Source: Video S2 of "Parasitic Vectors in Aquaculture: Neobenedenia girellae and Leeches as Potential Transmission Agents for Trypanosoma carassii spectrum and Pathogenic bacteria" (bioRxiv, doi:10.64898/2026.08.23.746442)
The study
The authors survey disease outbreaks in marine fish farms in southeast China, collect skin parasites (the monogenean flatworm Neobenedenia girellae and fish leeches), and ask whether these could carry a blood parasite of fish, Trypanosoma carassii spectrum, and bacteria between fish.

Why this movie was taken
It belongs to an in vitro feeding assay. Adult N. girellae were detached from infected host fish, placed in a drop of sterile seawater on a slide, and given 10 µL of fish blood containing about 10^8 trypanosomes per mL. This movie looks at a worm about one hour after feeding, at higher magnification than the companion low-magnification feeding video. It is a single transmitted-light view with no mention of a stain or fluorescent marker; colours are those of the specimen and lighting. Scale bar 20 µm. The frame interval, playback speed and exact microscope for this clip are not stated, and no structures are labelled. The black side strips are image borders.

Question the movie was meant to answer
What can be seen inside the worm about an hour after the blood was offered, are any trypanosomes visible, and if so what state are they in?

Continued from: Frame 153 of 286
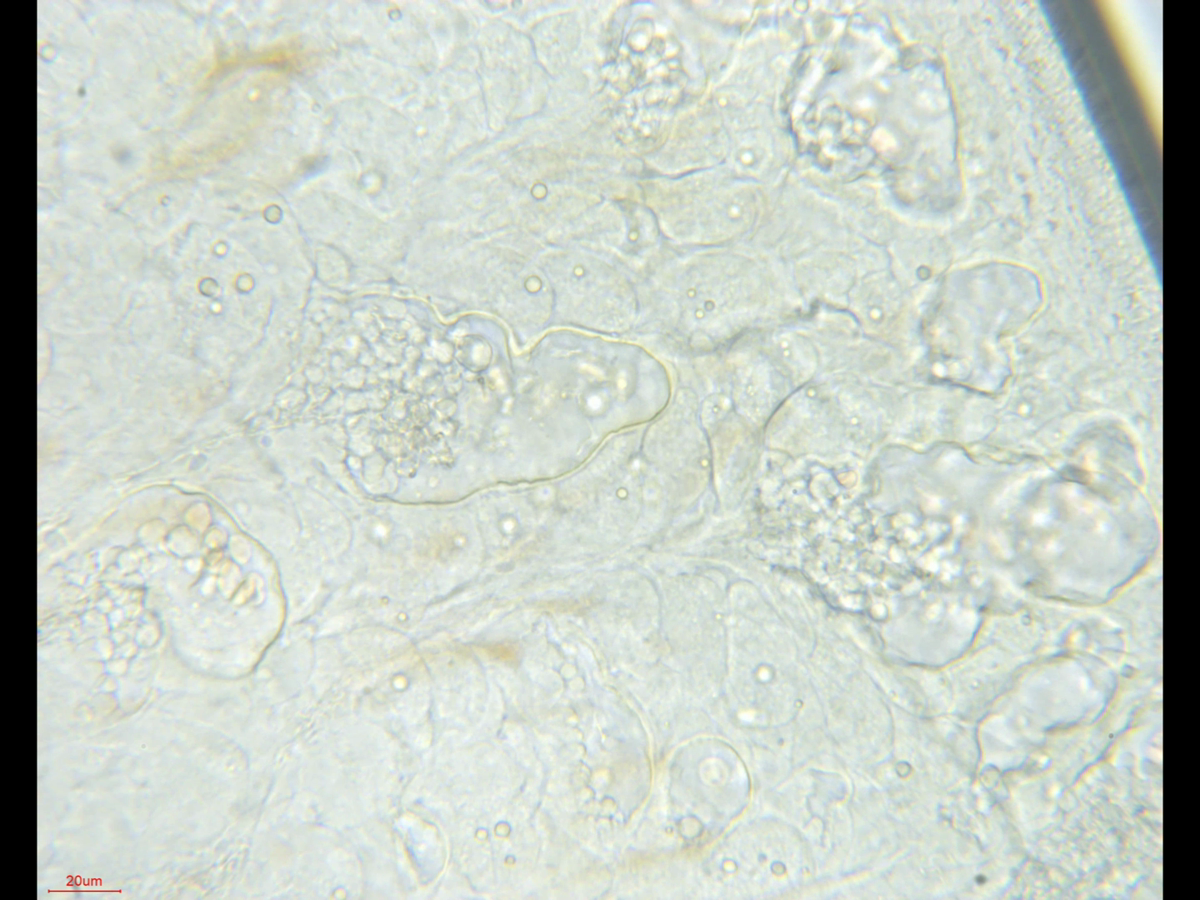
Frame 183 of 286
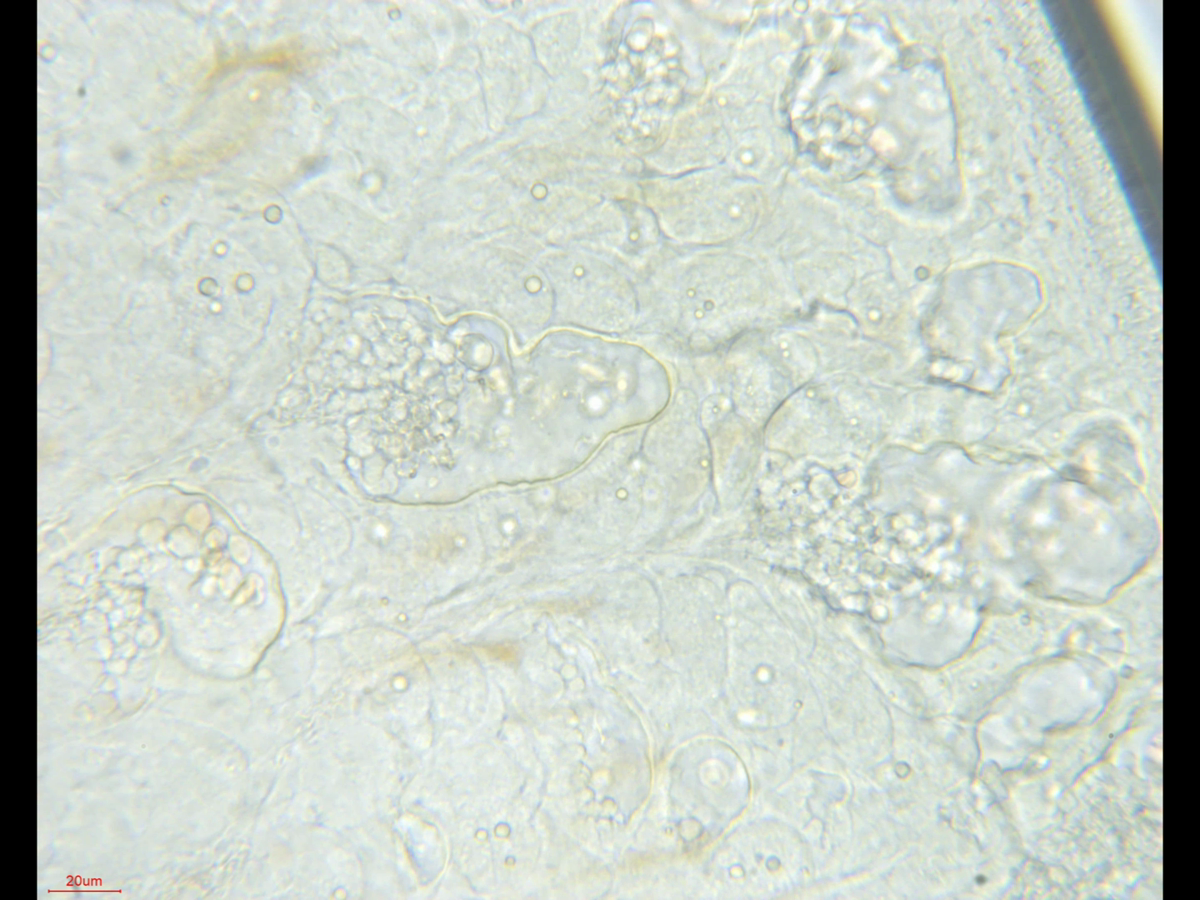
The slender body in the central sac bends into a clear S. Its body curves one way near the lower wall while the fine filament at its upper end curves the other way; later the S collapses into a curl and the filament leaves the plane. Opposed curves in one thin body, changing while the wall and neighbouring bodies stay fixed, are what a beating, flexible cell produces and what a stiff fragment or a drifting granule does not. The most probable identity is a trypanosome, alive when filmed. It remains within about a body length of where it began.

The worm's margin reaches the end of its backward movement and rests, having returned about 2 µm since the reversal began, then starts forward very slightly. The deeper sacs hold still.

Granules keep shifting in the narrow strand that leads to the large marginal sac, most strongly within about 50 µm of it. Two refractile droplets in a rounded cell of the deeper tissue have also drawn closer, from about 14 to 11 µm apart.

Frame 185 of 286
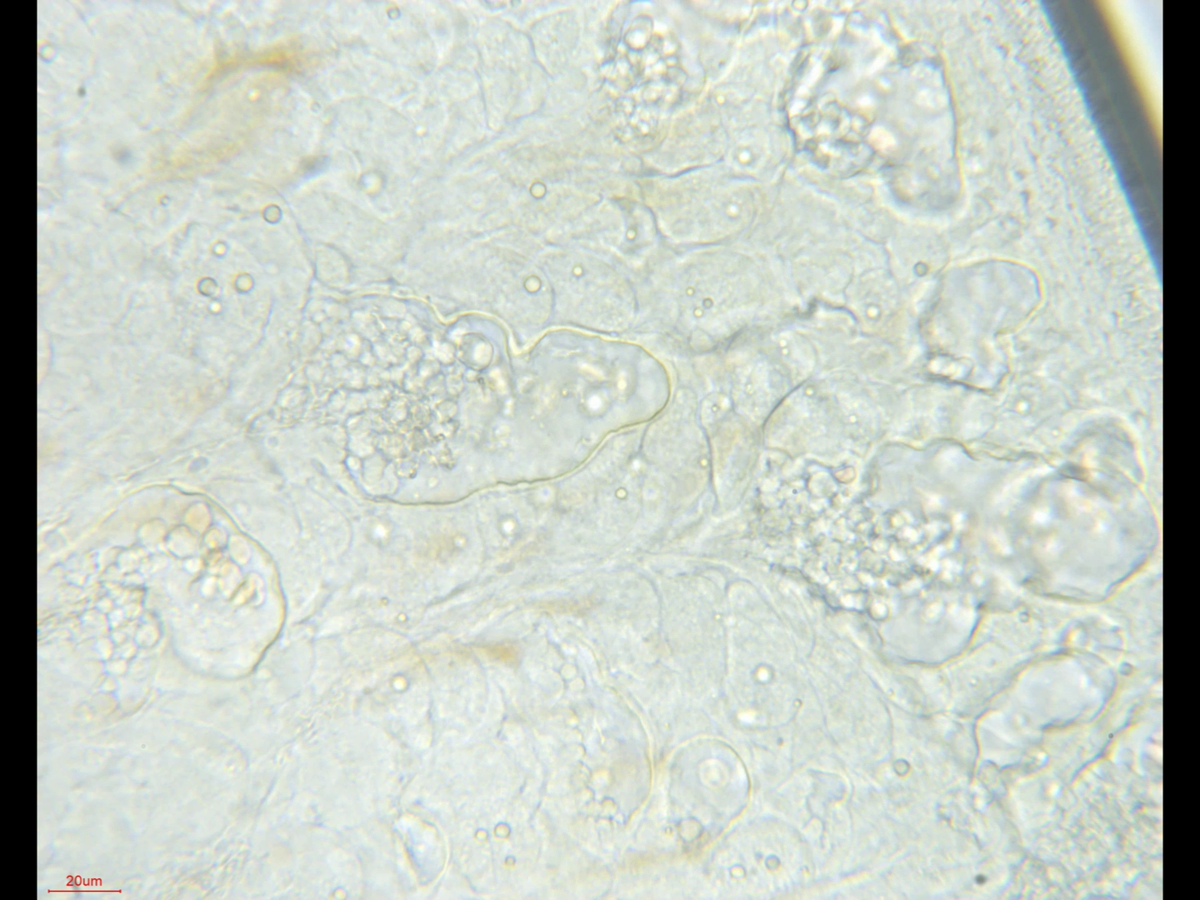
The tissue under the worm's margin slips forward again. The small and large marginal sacs and the droplets near them shift together by about 0.5–1 µm along the body edge, in the original direction, while the central and inner curved sacs stay nearly put. The margin has therefore gone forward, back and now forward again. Alternating movement of this kind favours weak body-wall muscle activity, although pressure changes on a flattened worm could also alternate.

The globules of the large marginal sac ride along in one heap, and one becomes more distinct, probably because the heap tilted or changed height. In the central sac, the slender body stays curled near the lower wall with a slightly different kink. The fixed bodies beside it did not change, so its kink is its own, but one new view is too little to judge its speed.

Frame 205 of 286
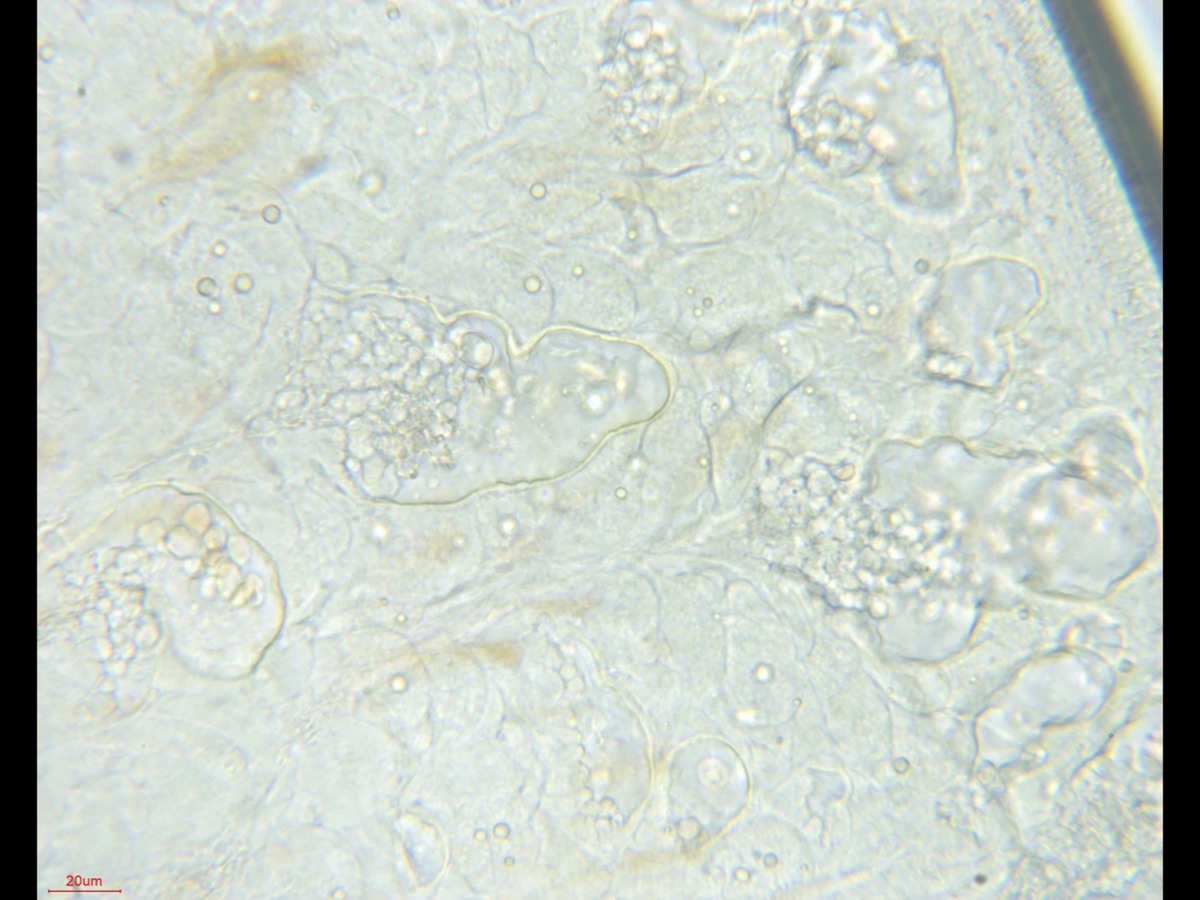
The slender body in the central sac ripples through several postures while staying near the lower wall. It takes the form of a wave, then a flatter curve, then a short loop, and ends as a bright spot with a dark curl beside it. This sequence needs a flexible body and occurs while the wall and the short bright bodies hold still, so active bending of a live cell remains the best explanation.

The worm's margin moves forward again by about half a micrometre, mostly late in the interval, and the sac walls show no squeezing.

The contents are not wholly still. In the central sac's heap and in the large marginal sac, some globules shift against their neighbours, and granules in the narrow strand leading to the marginal sac continue to advance toward it over its last 20 µm or so. Nothing bursts or empties. These slow local rearrangements could be gut contents being pushed along, or vesicles moving within gut-lining cells.

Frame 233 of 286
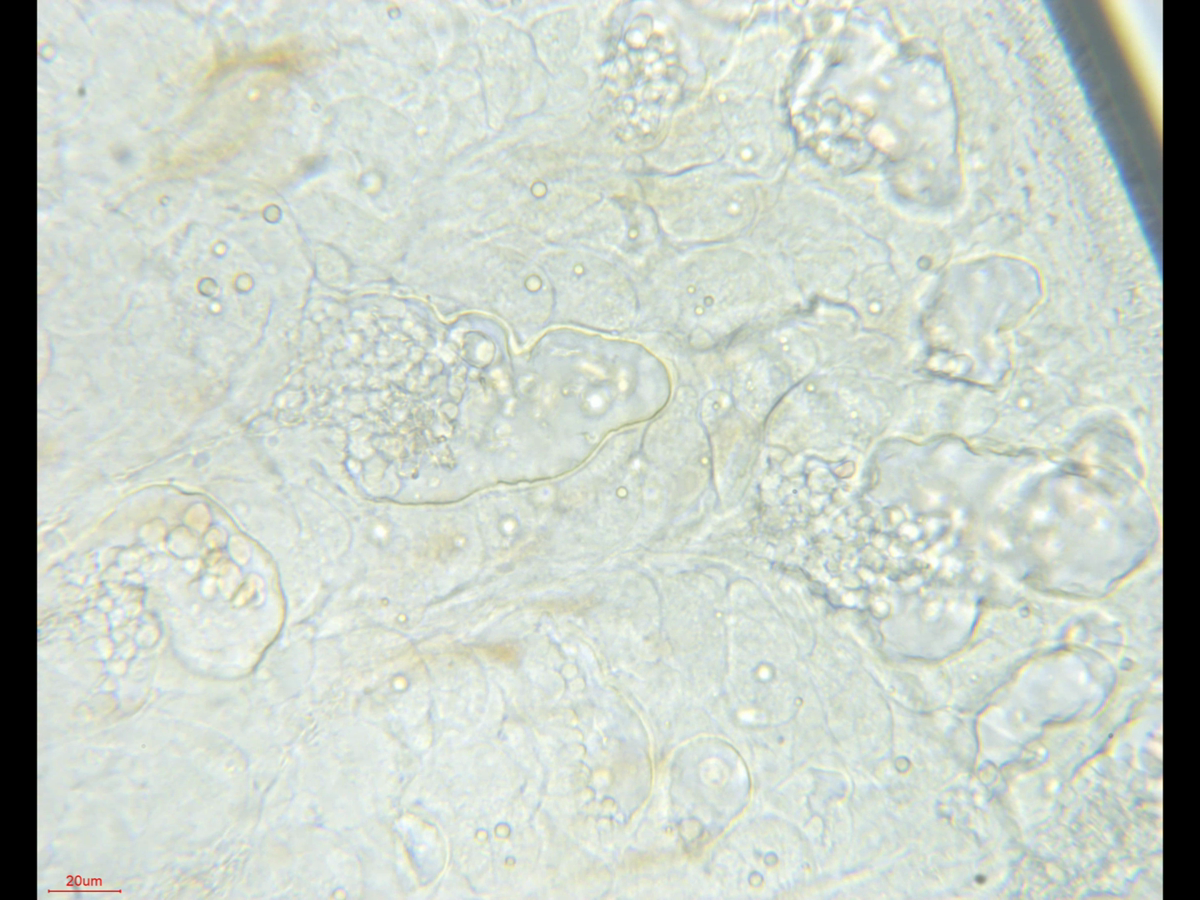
A second spread of granule movement begins deep in the narrow strand leading to the large marginal sac. The changes are strongest about 130–160 µm from the sac, a stretch that had been quiet before. If the strand is a gut branch, a fresh portion of contents may be entering its inner end; activity of some other duct or cell process is possible.

In the central sac, the slender body coils tightly into a comma for several views, then opens into a sharp zigzag. It keeps its place near the lower wall, and the bodies beside it do not change shape. Holding a coil and then unfolding is further evidence of a live, flexible cell.

The worm's margin creeps forward by about 0.5 µm for the sacs and 1 µm for the droplet while the central sac stays put. A few globules in the central heap shift against one another, but none bursts or disperses.

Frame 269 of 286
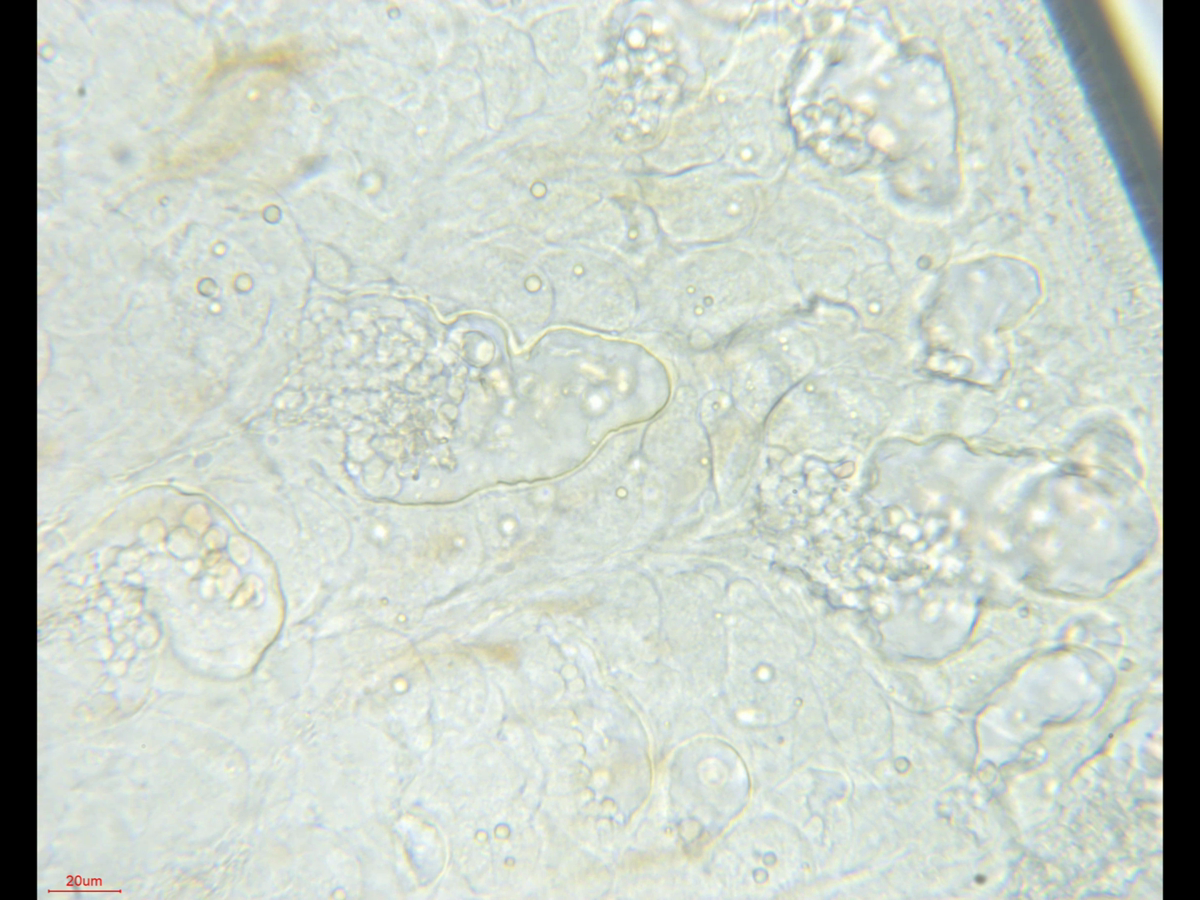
The slender body in the central sac unfolds from a zigzag through a V into a long, thin line that reaches from the lower wall toward the round globule. Its wall end stays within a few micrometres while the rest swings and straightens, as would happen if the cell were tethered or resting by one end. It is faint by the last view, probably because part of it has left the focal plane.

The granule movement in the narrow strand has spread about 20–30 µm toward the large marginal sac during this interval, while the tissue on either side stays still. This looks like transport along the strand, probably of gut contents, toward the marginal sac. Its speed is unknown because the frame interval is not given.

The worm's margin has paused, with sacs and droplet moving by half a micrometre or less. No intact fish red cells are recognisable, so these sacs may hold little fresh blood or blood already altered; the flexible cell nevertheless shows that an intact, motile organism is present in one of them.

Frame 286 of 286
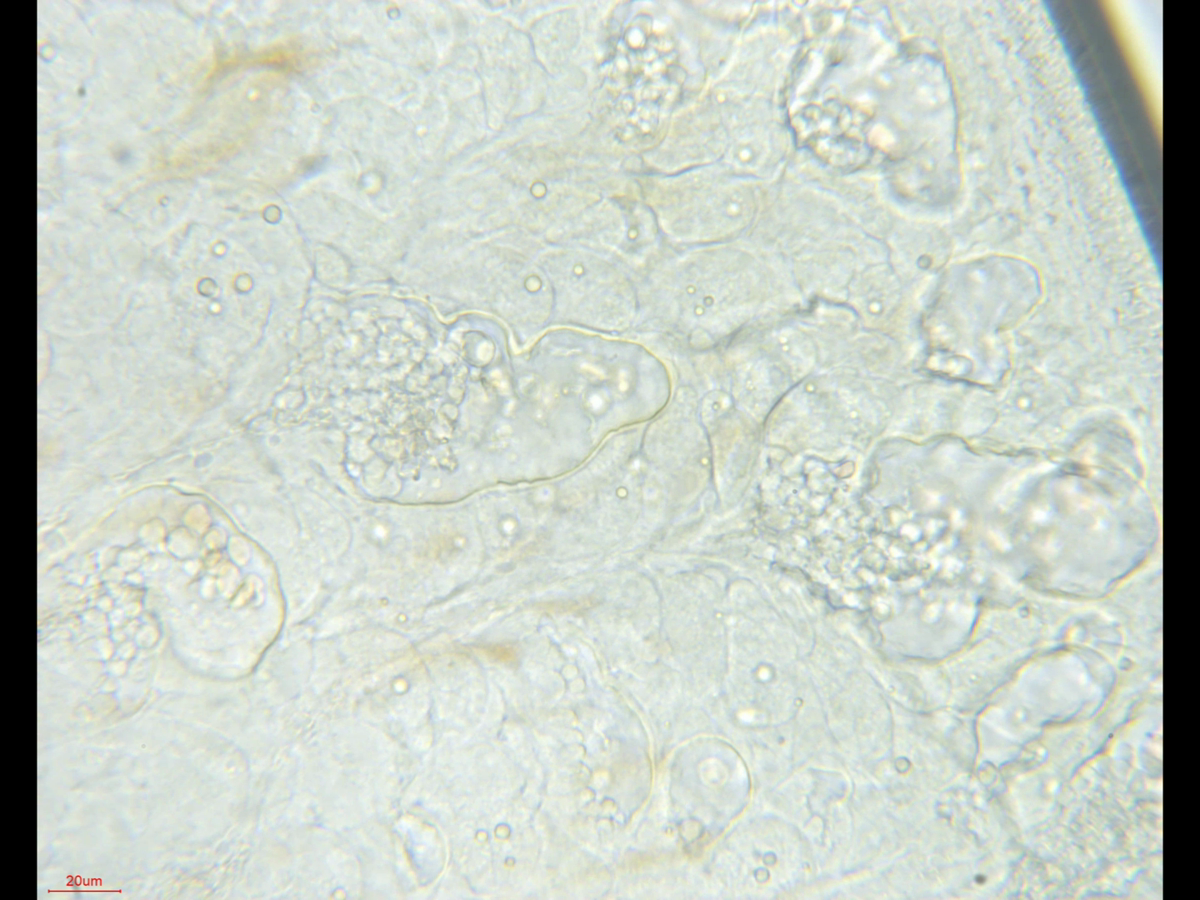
The slender body is still changing shape at the end of the movie. It now shows as a thin, wavy filament running from the lower wall of the central sac toward the round globule, with bends that differ between views, while the wall and the short bright bodies stay fixed. A short wavy body also emerges from the globule heap of the large marginal sac in the last views; it may be a second such cell, with less certainty.

The worm's marginal and deeper sacs hold their places, and the globule heaps hardly change. Granule movement in the narrow strand has come nearer the large marginal sac.

At the offered density, a sac of this size filled with undiluted blood would hold roughly ten trypanosomes, assuming it is about 20–40 µm deep, so one or two in the focal plane is plausible. A probable trypanosome therefore remains motile about an hour after the blood was offered. This shows survival of at least one cell until then. It does not show multiplication, infectivity or escape from the worm.

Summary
The worm shows thin-walled sacs in its parenchyma, holding clear fluid and heaped globules. I read them as probable gut caeca, where capsalids are generally thought to digest host material in lining cells. The frame interval is unknown, and the picture changes only about every fourth frame, so I give frame numbers and no speeds. In the central sac, a slender body bends, coils and unfolds from frame 1 to frame 286 while staying near the lower wall. The tissue under the body margin slid about 4 µm along the edge between frames 1 and 33, went back about 2 µm between frames 125 and 173, and moved forward again by frame 250, while deeper sacs stayed nearly put. One-way settling does not explain that, so weak body-wall muscle activity is more likely. The blur in frames 109–112 was a single degraded view. The sacs stayed intact, without bulk emptying or lysis. Globules slowly changed places in the outer and central heaps but not in the inner curved sac.

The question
About an hour after blood was offered, the worm contains sacs with clear fluid, globules (some tinted) and brownish patches. I recognise no intact red cell. One probable trypanosome is visible in the central sac, and it is motile. It is about 1 µm wide and at least 12 µm long in the plane, and appears as a hook (frame 1), an arc (frame 9), a U (frames 41–45), an end-on dot (frames 65–77), a rod (frames 101–117), an S with a fine filament (frames 157–173), a coil (frames 213–225) and a wavy line (frames 277–286). The wall and the short bright bodies beside it hold their shapes, so tissue movement and passive wobble do not explain this. It does not travel beyond about a body length, like the tumbling that most *T. carassii* show in fresh blood (PMC6759355). The species cannot be read from the image, and another flagellate is not excluded. A second, less certain body flickers at the globule heap of the large marginal sac (frames 37–53, 117, 281–286). Survival of at least one cell is supported; multiplication or transmission is not shown.

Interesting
First, the motile cell keeps one end near the sac wall for much of the movie (frames 93–286). It could be anchored by its posterior end, as *T. carassii* does on cells and glass (PMC6759355), which might help it resist being flushed onward. My confidence is low to moderate. High-speed imaging through depth, with labelled trypanosomes, would test it.

Second, granule movement spreads along a narrow strand toward the large marginal sac, once up to about frame 205 and again from about 150 µm away (frame 225) to about 120 µm (frame 285), while neighbouring tissue is still. It may be gut contents pushed into a blind branch. I am moderately confident of the movement and less so of the strand's identity. A dyed blood meal would show whether the strand joins the gut.

Third, two refractile droplets in a rounded cell draw together, from about 16 µm apart (frame 1) to 11 µm (frame 183) and 7 µm (frame 277). They may be lipid carried by movement within the cell. Their depth is unknown; lipid dye and three-dimensional tracking would test it.

Fourth, tint lies within individual globules of the inner curved sac while neighbours look clear (frame 113). Vesicles at different stages of haemoglobin digestion could explain this, but so could yolk or worm pigment, and my confidence is low. Absorption spectra in blood-fed and unfed worms would help.

